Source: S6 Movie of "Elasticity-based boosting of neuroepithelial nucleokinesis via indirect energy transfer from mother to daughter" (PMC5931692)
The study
The authors use live imaging, laser ablation, mechanical tests and simulations on the embryonic mouse cerebral wall. They ask how the nuclei of neural progenitor cells, which are elongated and span the wall, move between its apical and basal sides during the cell cycle, and what mechanical properties the tissue near the apical surface has.

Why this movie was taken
It is part of the description of the apical surface and the space just beneath it. A cultured cerebral wall from an embryonic day 13 ZO1-EGFP transgenic mouse was filmed; no drug or ablation is mentioned. White: ZO1-EGFP, marking the meshwork of cell borders at the apical surface. Magenta: H2B-RFP, marking the nuclei/chromosomes of a sporadically labelled clone. Left: orthogonal projection (side view, apical surface at the bottom). Right: en face projection. Images were reconstructed from optical sections 0.75 µm apart over 30 µm; 1-min intervals; printed clock 0 to 160 min. Scale bar 10 µm.

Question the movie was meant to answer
How does the apical surface behave over time near a labelled progenitor, and what does its nucleus do?

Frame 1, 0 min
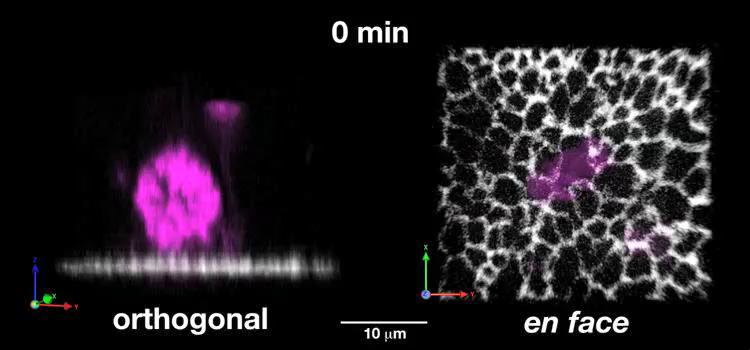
The embryonic cerebral wall is a pseudostratified neuroepithelium. Each progenitor spans it, and neighbouring cells are joined at their apical ends by junctions containing ZO1. From other work, nuclei move basally after division, replicate DNA away from the apical surface, return in G2 and divide at that surface. Because a nucleus is much wider than most apical endfeet, the space just beneath the surface is crowded by slender apical processes and arriving somata. The movie asks how the junctional meshwork behaves while a labelled cell divides there.

One labelled progenitor is probably already in mitosis at the apical side. Its H2B-RFP mass looks like a round nucleus about 10 µm across from the side, but seen from the ventricle it is a bar about 11 µm long and less than 5 µm thick. The chromatin is therefore a disc standing upright on the surface, which with its ragged, finger-like rim and internal gaps suggests a prometaphase or metaphase plate seen face-on. A flattened late G2 or prophase nucleus cannot be excluded from one frame. A large endfoot under the middle of the bar, several times the size of most others, is probably this cell's own. A second labelled nucleus lies more basally, only partly in view; the faint strand below it is probably its apical process. The apical meshwork is continuous and flat in side view.

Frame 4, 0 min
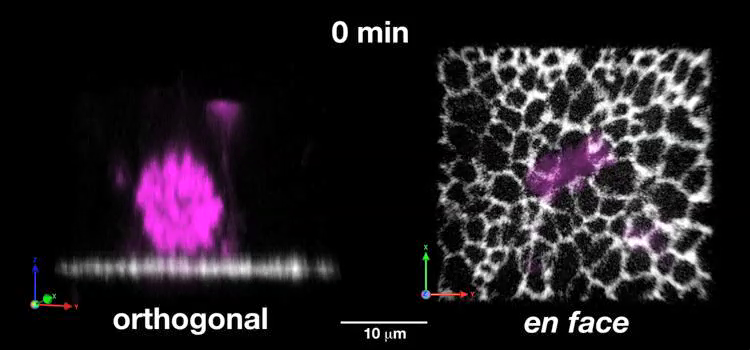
The progenitor is holding its chromosomes as an upright disc at the apical surface, most likely a prometaphase or metaphase plate. From the ventricle, the H2B-RFP bar stays about 11 µm long and less than 5 µm thick over these 3 min. It swings by roughly 15° about the apicobasal axis and partly back, while the neighbouring borders keep their orientation. A spindle rocking in a rounded cell would turn its plate like this, although the spindle itself is not labelled. In side view the dark gaps shift and shrink and the rim becomes more knobbly, as expected if chromosomes move within the disc and the disc turns slightly. The changing gaps are therefore not a reliable sign of nucleoli.

The chromatin stays just above the ZO1 layer, so apical migration has essentially finished. The junctional meshwork stays continuous and flat, and most endfeet keep their neighbours, so the mitotic cell is not visibly deforming it. The more basal nucleus and its process stay put.

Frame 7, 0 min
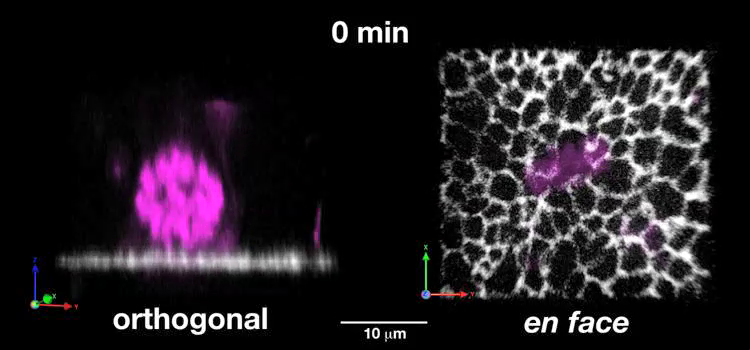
The progenitor keeps its disc of chromosomes upright at the apical surface and is still most likely in prometaphase or metaphase. Face-on, in side view, the H2B-RFP mass resolves into thick clumps and strands with dark clefts between them and a finger-like rim, the look expected of chromosome arms in a plate. Edge-on, from the ventricle, it remains a bar about 11 µm long and less than 5 µm thick, rocking by about 10°. The sister chromatids have not begun to separate, since no split runs along the bar.

The chromatin keeps its distance from the ZO1 layer, which stays flat, and the surrounding endfeet largely keep their neighbours, so mitosis is not visibly remodelling the junctions. The basal nucleus dims at the volume's edge as the tissue drifts slightly, so this is no sign of migration. A thin H2B-RFP strand newly visible above the distant surface probably belongs to another labelled cell.

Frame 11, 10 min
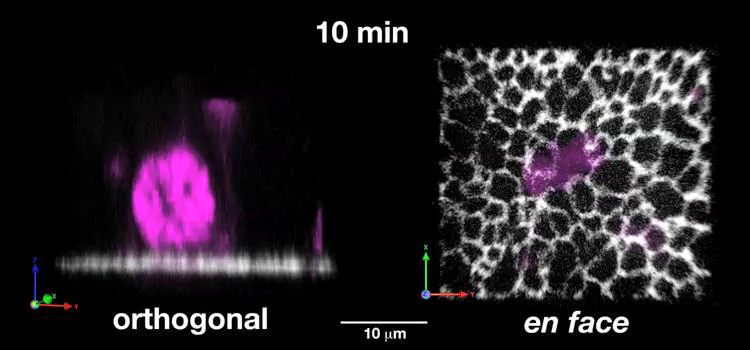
The progenitor remains in mitosis with its plate upright at the apical surface, and the plate now rocks more clearly. Seen from the ventricle, the H2B-RFP bar turns by up to about 25° within roughly a minute and then swings back, while the neighbouring cell borders hold still. Such rocking would fit a spindle pulled by its astral microtubules before it settles on a division axis, though neither spindle nor cortex is labelled. In side view the clumps merge and an oblique cleft opens beside a small gap. Chromosome movement within the plate and the turning of the disc could both do this. The bar keeps its thickness, so anaphase has not begun.

The clock evidently prints in 10-min steps, so the notes at clock 0 spanned several minutes; this interval is about 4 min at the stated frame rate. The progenitor has therefore stayed apical for some 10 min without retreating. The ZO1 layer remains flat and the neighbouring endfeet keep their borders, so junctions are bearing this crowding without visible rearrangement. The basal mass brightens again in place, consistent with its earlier dimming being drift.

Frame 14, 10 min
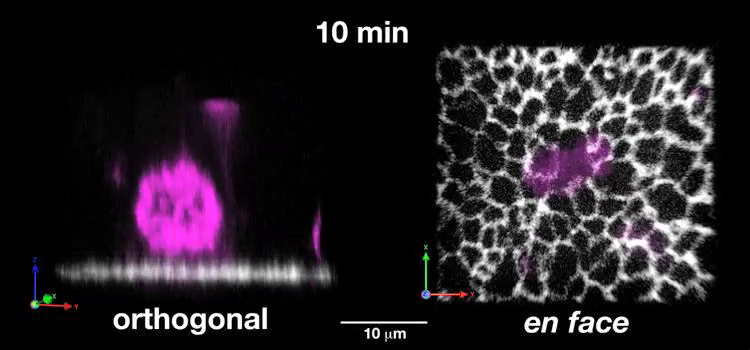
The progenitor is still holding its plate at the apical surface and has not entered anaphase. From the ventricle the H2B-RFP bar keeps its length near 11 µm and turns by only a few degrees. It thickens slightly, by well under 1 µm, while its side-view outline becomes a little shorter and rounder. A plate tilting slightly, or chromosomes shifting along the spindle, would produce both changes; mitotic rounding of the cell cannot be read from a chromatin label. The oblique cleft closes and several separate gaps open within about 3 min, so the arrangement inside the disc keeps changing although the disc itself persists.

The ZO1 layer and the chromatin drift together, so the plate keeps its close apical position. The meshwork stays flat and most endfeet keep their neighbours. The basal nucleus remains at the edge of the imaged volume with nearly the same signal, so it shows no migration in this interval.

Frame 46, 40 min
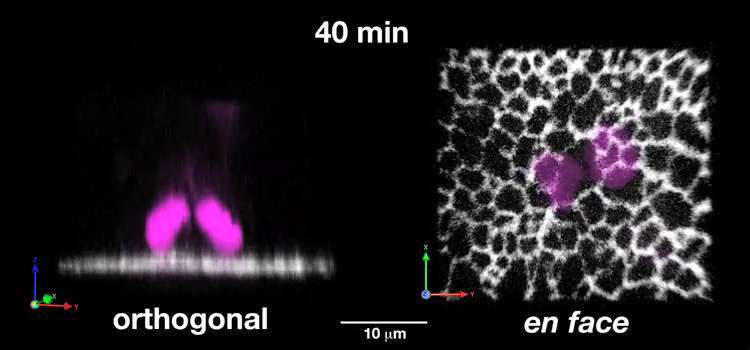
The progenitor has divided at the apical surface and its daughters are in telophase or just beyond it. The upright plate first turned by some 50° about the apicobasal axis, mostly in its last minutes. It then split lengthwise at about 23 to 24 min, marking anaphase onset. The sister sets moved from about 5.5 to 7 µm apart in some 3 min, then more slowly to about 9 µm by 40 min. Both stayed at nearly the same height, so the division axis was parallel to the surface, but within that plane it swung by a further 35° to 40°. Over the last 4 min or so the basal ends of the sets came together while their apical ends stayed apart. This probably reflects a furrow closing from the basal side: in mouse cortical progenitors dividing this way, the contractile ring starts basally and ingresses apically (PMC7112955). No membrane marker shows it here. A faint strand above the converging ends may be the basal process.

The mother's large endfoot is exposed between the sets and is still a single, undivided outline, so the apical surface has not yet been partitioned. One set overlies several small endfeet, so the daughter's soma probably overhangs neighbours. The ZO1 layer remains flat. The second, basal nucleus fades even when the surface returns to the same level, so it has probably moved basally out of view, though bleaching could add.

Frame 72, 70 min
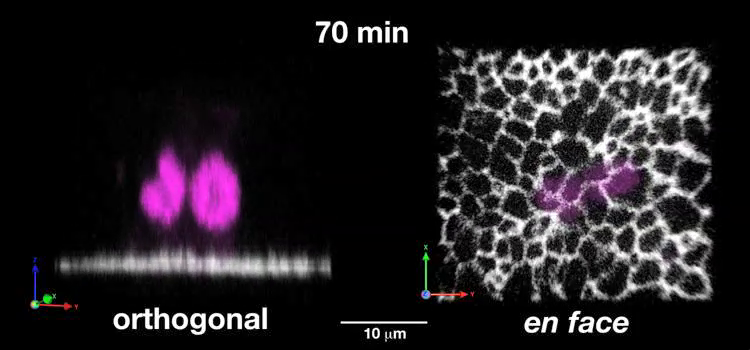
The daughters have entered early G1: their nuclei re-form, then begin moving basally together, while the mother's apical endfoot narrows between them. The compact chromatin sets first lose their tilt and broaden, then swell and elongate along the apicobasal axis. One becomes an oval about 9 µm tall, with a paler, less even centre, which fits decondensing chromatin and nuclear import. Its sister develops a deep cleft and a narrow basal lobe. It may be squeezing past unlabelled neighbours, or may have re-formed with a lobed shape.

The gap between nuclei and ZO1 layer widens gradually by roughly 3 µm while that layer stays nearly fixed, so this is not drift. Faint H2B-RFP now spans the gap, probably marking the daughters' apical processes, so both likely remain attached. What drives the departure is not shown; crowding by neighbouring somata could push the nuclei passively, or actomyosin or motors could act.

In the meshwork, the endfoot shared by the daughters loses roughly a third to a half of its area from about 50 min. It becomes a slender strip with a waist between the two nuclei. This is probably the apical end of cytokinesis dividing the endfoot between them, since cortical furrows usually cut perpendicular to the surface (PMC4309187). No ZO1 border crosses the waist yet. The sheet as a whole stays continuous and flat.

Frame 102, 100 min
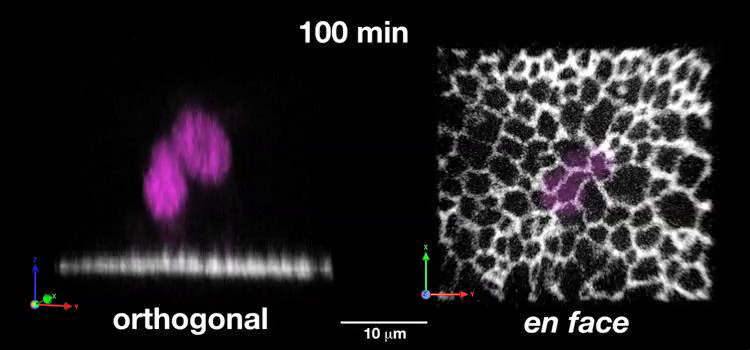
The sister nuclei leave the apical surface at different rates, and their order reverses. For roughly the first 10 min the cleft nucleus is ahead by about 1 µm. It then stalls about 6 µm from the ZO1 layer and slips back by some 0.5 µm. Its sister starts climbing in earnest only near 77 min and overtakes it near 84 min. By the end of the interval that sister is about 10 µm from the layer, a gain of about 6 µm. Shared tissue drift cannot explain this divergence. The new leader also shifts laterally by about 2.5 µm until it partly overlies its sister, as if filling space between neighbouring cells. From other work, the sister that inherits the basal process moves more directly (PMC4309187); inheritance is not visible here, and unequal crowding or motor activity could also separate them.

The lagging nucleus has lost its cleft and become spindle-shaped, so its lobing was transient, from squeezing or nuclear re-formation. Both nuclei are dimmer, fitting chromatin decondensation, although bleaching and depth could contribute.

At the surface, the waist of the mother's endfoot closes and a ZO1 border brightens across it from about 80 to 100 min. It leaves two small daughter endfeet of roughly 3 to 5 µm². Each daughter therefore probably keeps its own apical attachment, as two faint H2B-RFP traces near the surface also suggest. The meshwork remains continuous and flat.

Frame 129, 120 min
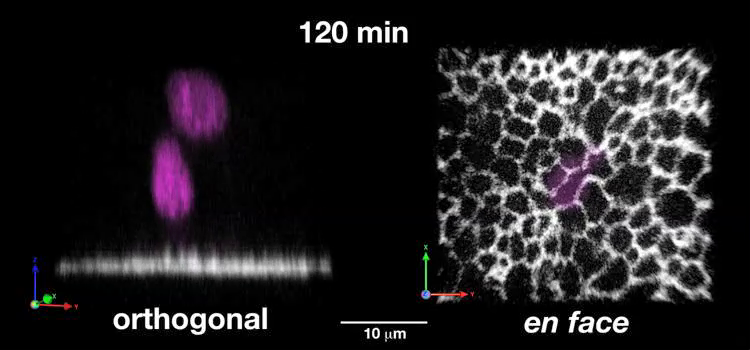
The sister nuclei have moved into a single file: the leading one keeps heading basally while the other still lingers near the surface. The leading nucleus gains another 5 µm or so relative to the ZO1 layer in about 27 min, about 0.2 µm/min and without a long pause. The lagging nucleus first settles about 1 µm apically, then regains most of that distance in the last few minutes, too little to call a departure. Its basal end tapers beneath its sister, probably because neighbouring somata confine it in a narrow column, though the sister could also block it.

Midway, a thin, gently curved strand runs from the leading nucleus toward the surface, well to one side of its sister. It could be that cell's apical process, but it carries nearly as much ZO1-EGFP as H2B-RFP signal, so its identity is uncertain and its later fading need not mean retraction. A haze persists beneath the lagging nucleus.

The meshwork remains flat and continuous, but it adjusts where the clone divided. The two neighbours flanking the sisters' endfeet had almost met between them; they now draw apart, leaving the endfeet side by side with only faint ZO1 between. One sister endfoot widens to about 4 to 5 µm². Junctions thus rearrange locally while nuclear traffic proceeds beneath them.

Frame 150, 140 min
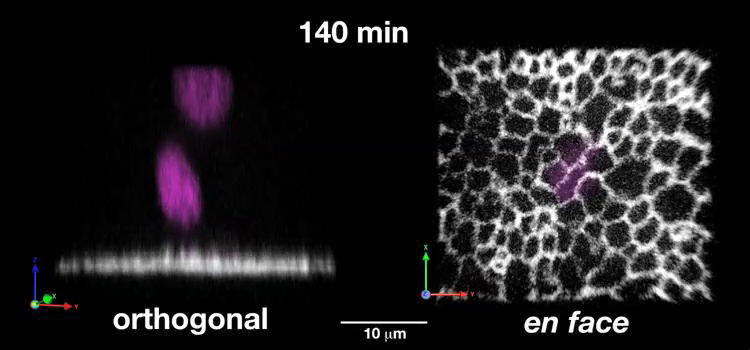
The sister nuclei are slowing, and neither now travels far. The leading nucleus climbs about 1 µm relative to the ZO1 layer in the first 8 to 10 min, clearly slower than before, then holds roughly level. Its basal end has left the imaged volume, so its flat top is not a shape change.

The lagging nucleus keeps its height while the leader climbs. Near 140 to 146 min it dips apically by a little under 1 µm, and then recovers part of that. It also tilts, its apical end swinging beneath the leader, and holds that position. Clear space has opened between the sisters, yet it does not follow, which weakens the idea that its sister blocks it. Unlabelled neighbouring somata probably hold or push it, although tension in its own process could also pull it.

Faint H2B-RFP still links it to the surface, consistent with a retained apical process. One sister endfoot keeps widening, to about 6 µm², while the other stays a narrow strip. The meshwork otherwise stays flat and continuous.

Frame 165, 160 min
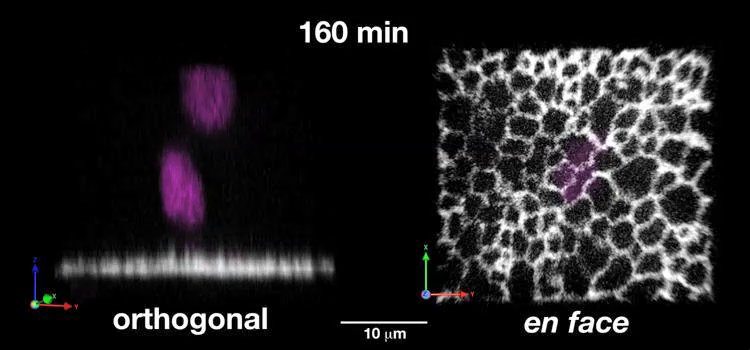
The sister nuclei have nearly stopped travelling. Measured from the ZO1 layer, the leader's lower edge stays about 15 to 16 µm away and the lagging nucleus stays 4 to 5 µm away. Tissue and nuclei shift together by up to 2 µm and return, which is shared drift. The leader's slowing has become a pause, and the sister's earlier dip does not continue.

The lagging nucleus keeps its tilted spindle shape, so it is probably still confined by unlabelled neighbours, and faint H2B-RFP beneath it still fits a retained apical process. The leader shifts sideways by roughly half a micrometre, perhaps making room among adjacent somata. A pause after an earlier climb would suit a push that wanes as crowding near the surface relaxes, but weakening motor activity would look the same.

The meshwork remains flat and continuous, with most endfeet near the clone keeping their neighbours. The two sister endfeet persist side by side, one broad and one narrowing further. The division, the splitting of the mother's endfoot and the nuclear departure have thus passed without visible breakage of the apical junctions.

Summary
Neural progenitors remain attached at the apical surface through ZO1-bearing junctions while their wide nuclei come and go just beneath it. Here a labelled progenitor is probably in mitosis from the start: its chromatin is an upright disc, about 11 µm across and less than 5 µm thick, that rocks about the apicobasal axis for some 20 min. The disc splits at about 23 to 24 min. The sister sets move about 9 µm apart by 40 min, along an axis parallel to the surface, then tilt together basally at about 42 to 45 min. The daughters' nuclei re-form and start basally at about 60 to 70 min. The mother's endfoot narrows from about 50 min, and a ZO1 border divides it in two between about 80 and 100 min. One nucleus leads at first but stalls; its sister overtakes it near 84 min, climbs at about 0.2 µm/min to about 130 min, then pauses with its lower edge about 15 to 16 µm from the ZO1 layer. The other stays 4 to 5 µm away. The force moving the nuclei is not shown.

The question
The movie answers this clearly for the nucleus and partly for the surface. The nucleus divides apically (plate at 0 to 22 min, anaphase at 23 to 24 min), then its daughters depart basally, staggered and at unequal speeds (70 to 160 min). The ZO1 sheet stays continuous and flat at this resolution throughout. It is not passive, however: the dividing cell's large endfoot shrinks, acquires a waist and becomes two small endfeet, and the flanking neighbours shift around them. The surface is therefore stable as a sheet but locally remodelled by division. Submicrometre bulging, junctional tension and stiffness cannot be judged. A single clone without perturbation also cannot separate passive crowding from motors or actomyosin.

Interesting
First, the sisters part and swap order: the nucleus that leaves first stalls, and the other ends about 10 µm farther from the surface. The separation is certain, its cause is not. In other mouse work the sister that inherits the basal process moves more directly (PMC4309187); unequal crowding or fate could also explain it. Label membranes and all nuclei, follow many pairs to their fates, and relieve crowding locally.

Second, one daughter nucleus is cleft and lobed at about 70 min, then becomes a smooth spindle by 100 min. I am fairly confident of the change. It could reflect squeezing between neighbours or incomplete reassembly. Imaging lamin and neighbouring membranes, then softening nuclei by lowering lamin levels, would separate these.

Third, division seems to finish from the basal side to the apical side. The sister sets converge basally about 20 min after anaphase onset, yet the shared endfoot is not crossed by a clear ZO1 border until 40 min or more after that, when the nuclei are already leaving. I am confident of the order, less so that the tilt marks the furrow, since neighbours could also tilt the sets. Imaging membrane, myosin and the midbody together with ZO1 would test it.

